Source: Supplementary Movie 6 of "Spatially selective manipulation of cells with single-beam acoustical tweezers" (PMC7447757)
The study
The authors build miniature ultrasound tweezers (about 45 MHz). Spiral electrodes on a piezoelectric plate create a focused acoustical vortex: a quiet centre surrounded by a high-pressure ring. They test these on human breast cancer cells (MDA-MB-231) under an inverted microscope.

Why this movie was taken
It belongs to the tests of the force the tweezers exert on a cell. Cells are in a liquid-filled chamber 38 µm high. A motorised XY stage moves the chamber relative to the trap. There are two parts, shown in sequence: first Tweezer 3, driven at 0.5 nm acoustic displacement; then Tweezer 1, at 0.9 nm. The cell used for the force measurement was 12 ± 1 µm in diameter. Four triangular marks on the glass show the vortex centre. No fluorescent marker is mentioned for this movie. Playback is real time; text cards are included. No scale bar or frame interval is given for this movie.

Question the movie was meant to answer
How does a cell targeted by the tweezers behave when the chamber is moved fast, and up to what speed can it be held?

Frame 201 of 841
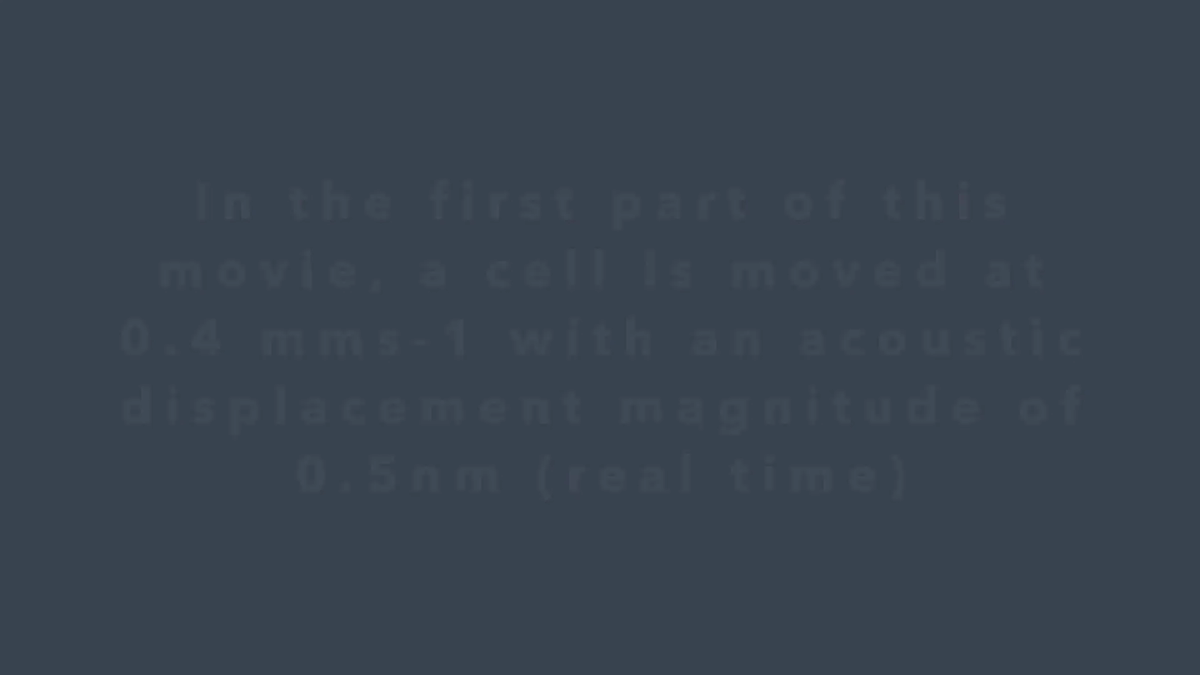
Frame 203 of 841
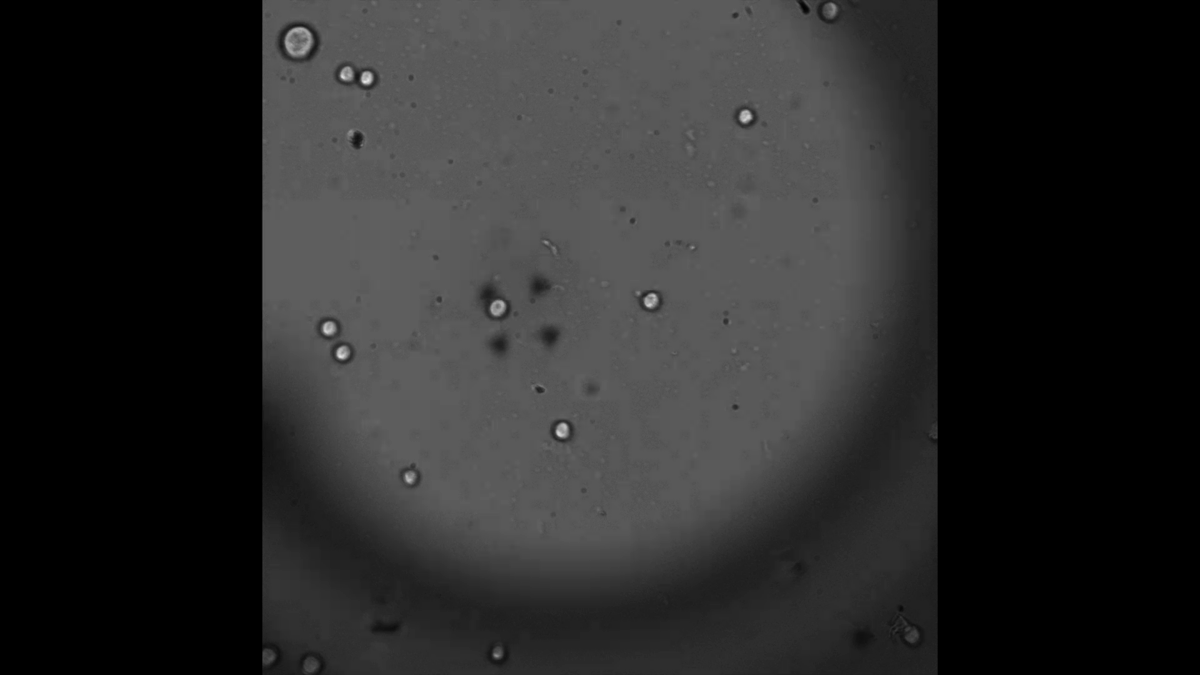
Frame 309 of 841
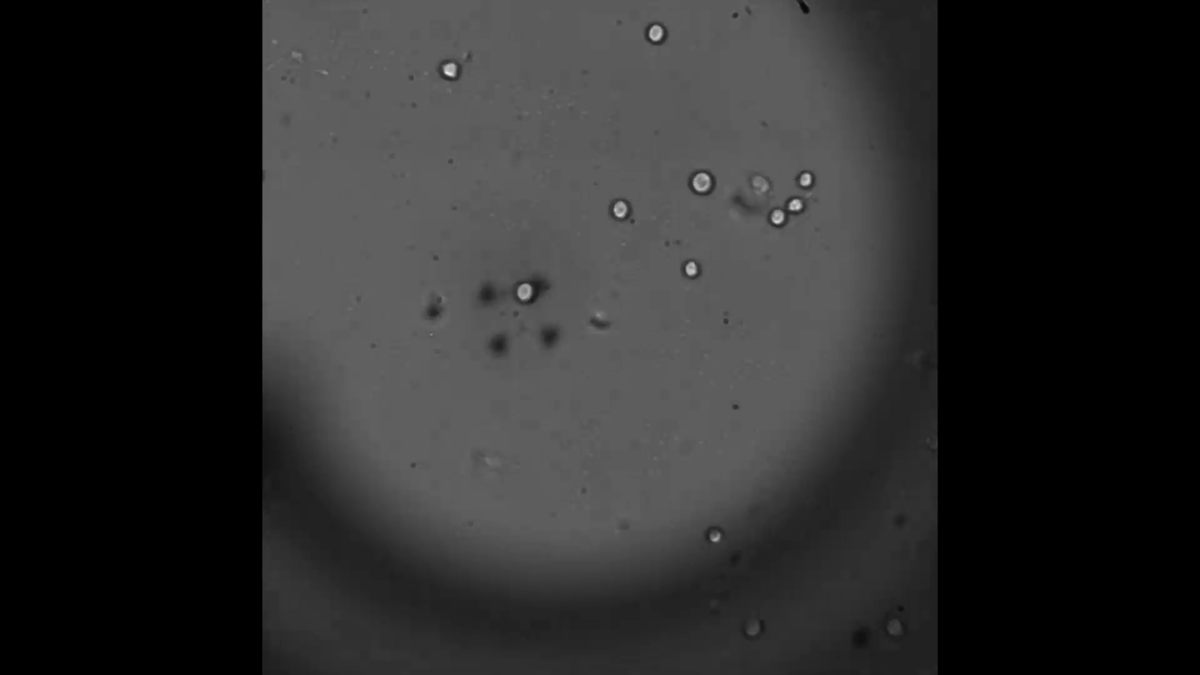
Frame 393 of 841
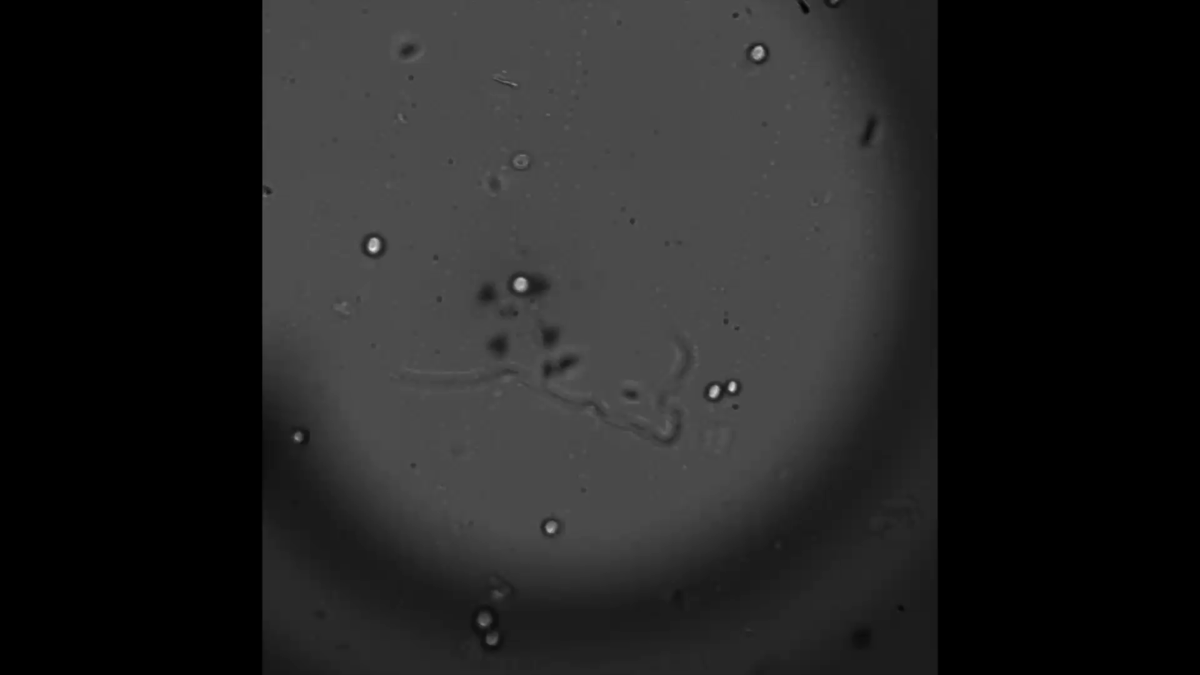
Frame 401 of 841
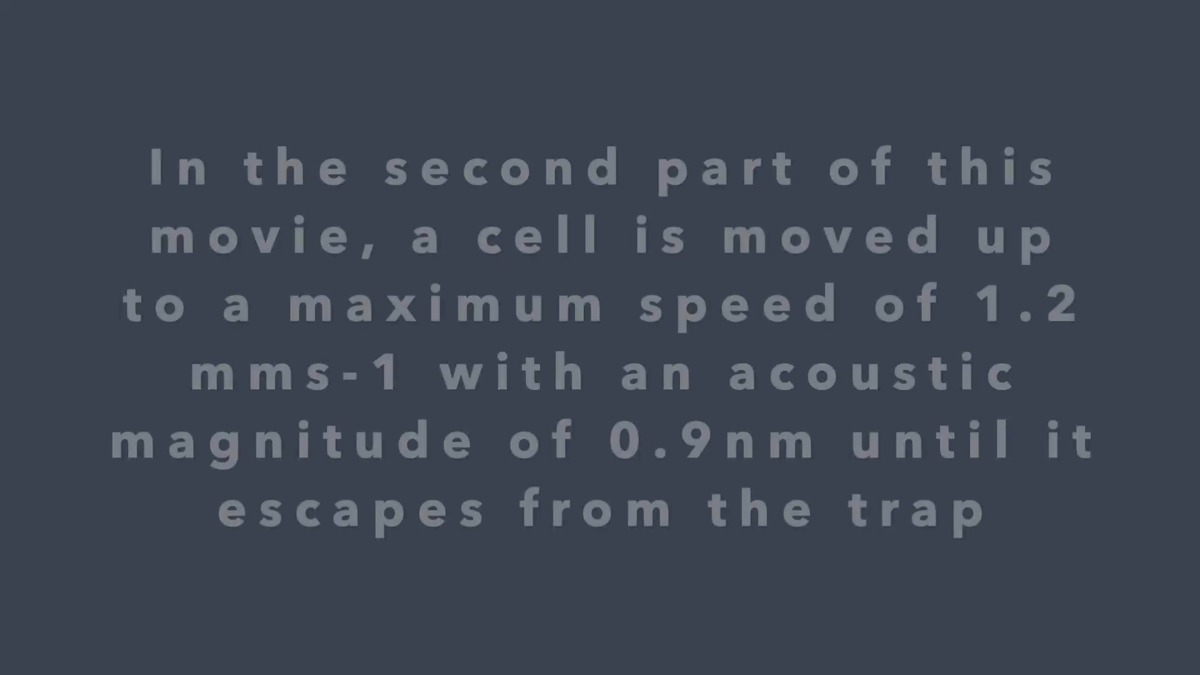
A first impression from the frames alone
A dark non-cell object stays at nearly constant distance from the trapped cell and moves part-way round it while the chamber streams past. Seen: a dark object not present beside the marks at 203 lies to one side of the target at 243, 267, 291, 309 and 315. By 339 it is downstream of the target on that side, and by 363 and 387-393 it has crossed to the other side of the downstream pole. Its distance stays about 4-5 cell diameters while its angle changes by more than 100 degrees and the neighbours are replaced several times. The notes describe debris only as being swept past. Inference: it is probably confined radially by a secondary ring of the vortex but free to slide along it. Drag would carry it toward the downstream pole, and azimuthal force from the vortex or streaming could add to this. It seems to be held through faster flow than the neighbour cell in an outer ring, which would mean the outer field grips some debris better than cells. Main alternative: it is debris in the coupling layer between the tweezer glass and the chamber, since it is blurred like the marks. I assume it is one object; the sampled frames leave gaps, especially 315-339.

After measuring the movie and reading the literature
Debris speck held near the trap's outer ring
One dark speck stops at a fixed distance from a sound-trapped cell and moves part-way round it while the other cells stream past; it is probably held by the weak outer part of the sound beam, and may lie in the oil under the chamber, but neither cause was tested.

The deciding tests, sound off and refocusing, cannot be done on this movie, so the motion is shown and its cause is inferred.

In part one, a cell is held by an ultrasound vortex while its chamber is driven past. One dark object drifts in from the left, almost straight toward the trap, and stops. I tracked it through frames 217-397. From 237 it stays 85.7 +/- 3.8 px from the cell while its bearing spans 138 degrees and the chamber travels about 1,740 px. The fitted circle is centred within 4 px of the cell, not on the glass marks. Of 57 bright tracks, 52 move at 0.9-1.1 of chamber displacement, several at the same radius; the object's ratio is 0.06. The observation is confirmed for this one object.

The first reader's account of the motion is only partly right. The object does not slide freely to the downstream side. It stays near one bearing at 297-325 under strong tangential motion, slides at 325-355, is fastest after passing the downstream point and rests beyond it. Uneven pockets in the outer ring, contact with glass or oil flow could each explain this.

It may also not lie with the cells. A cell clump crosses its position with little effect (one event), it moved quickly while the chamber was nearly still, and two other dark objects stall while nearby cells move at full speed. A layer of silicone oil lies under the chamber. Against this, a 38-um chamber might allow objects to pass each other, and the slow objects do not keep one fraction of chamber speed. The claim that the outer field grips debris better than cells therefore cannot be made.

The likeliest radial hold is the band outside the first ring: Fig. 2f shows a stable zero near 83 um, close to 86 px on an assumed scale. Evidence against: a similar object in Movie 3 sits at 121-140 px, and the two stalls in Movie 6 are at about 200 and 275 px. Streaming remains open. A similar case appears in 1 of 4 other movies opened, and Movies 2 and 5 were scanned only in part.

The paper predicts outer equilibria and mentions a weak second ring, but no passage read reports this object; Figs 1 and 3-6 were not viewed. The group's 2019 paper says secondary rings can trap particles. What remains new is one measured arc, of mainly technical interest.

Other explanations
1. Debris in the chamber, held by the second ring (first reader's version), about 25%. For: same force field; the text says the second ring can slightly affect free cells. Against: tracks at the same radius pass at ratios 0.93-1.01; one clump passes over it; other dark objects are slow far from the trap.
2. Oil flow or acoustic streaming holding it without radiation force, about 15%. For: inward drift with a nearly still chamber; stalls of two other objects. Against: a chamber-driven flow would not by itself give an arc centred on the cell. Streaming was not separable.
3. Free sliding with drag to the downstream pole, under 10%. Against: parked at 297-325 under strong tangential motion, fastest after the pole, rests about 35-50 deg beyond it.
4. Azimuthal push by the vortex as the only cause of sliding, under 10%. For: net counter-clockwise in 2 of 2 held objects. Against: the angle reverses several times.
5. Sticking to static glass: under 5% for the radius, but may explain parking.
6. Several objects, static dirt or tracking error: rejected; one continuous track seen by eye.

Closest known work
Nearest: PMC6461452 (Baudoin 2019, passages opened), which says cylindrical vortices have 'spurious secondary rings of weaker amplitude that can also trap particles', and uses an oil couplant; for its spherical tweezers power was kept so the second ring would not trap. Same: secondary-ring trapping. Left as new: one measured arc in a spherical-vortex cell tweezer, with parking bearings, possibly in the coupling oil. PMC7447757 (source, opened): predicts outer zero-force radii and mentions a weak second ring acting on cells; no held debris. PMC11501139 (search result only, not opened): designed concentric optical rings for orbiting particles.

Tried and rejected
Orbit centred on the marks (SD 19 px against 3.8 px from the cell). Simple shear in oil at one slow fraction: the 0.43 averages mix stalls with near-full-speed runs, and one track switched objects. Sharpness as a layer test: overlapping values (object 0.14-0.33, marks 0.14-0.16). Movie 5 slow tracks as repeats: in the frames viewed only marks, fixed dirt and the trapped cell's rim were there. Trap centres in a check were off for Movies 3 and 5; Movie 3 was re-measured. A check returned nothing. Frame rate and scale are unknown, so speeds are px per decoded step.

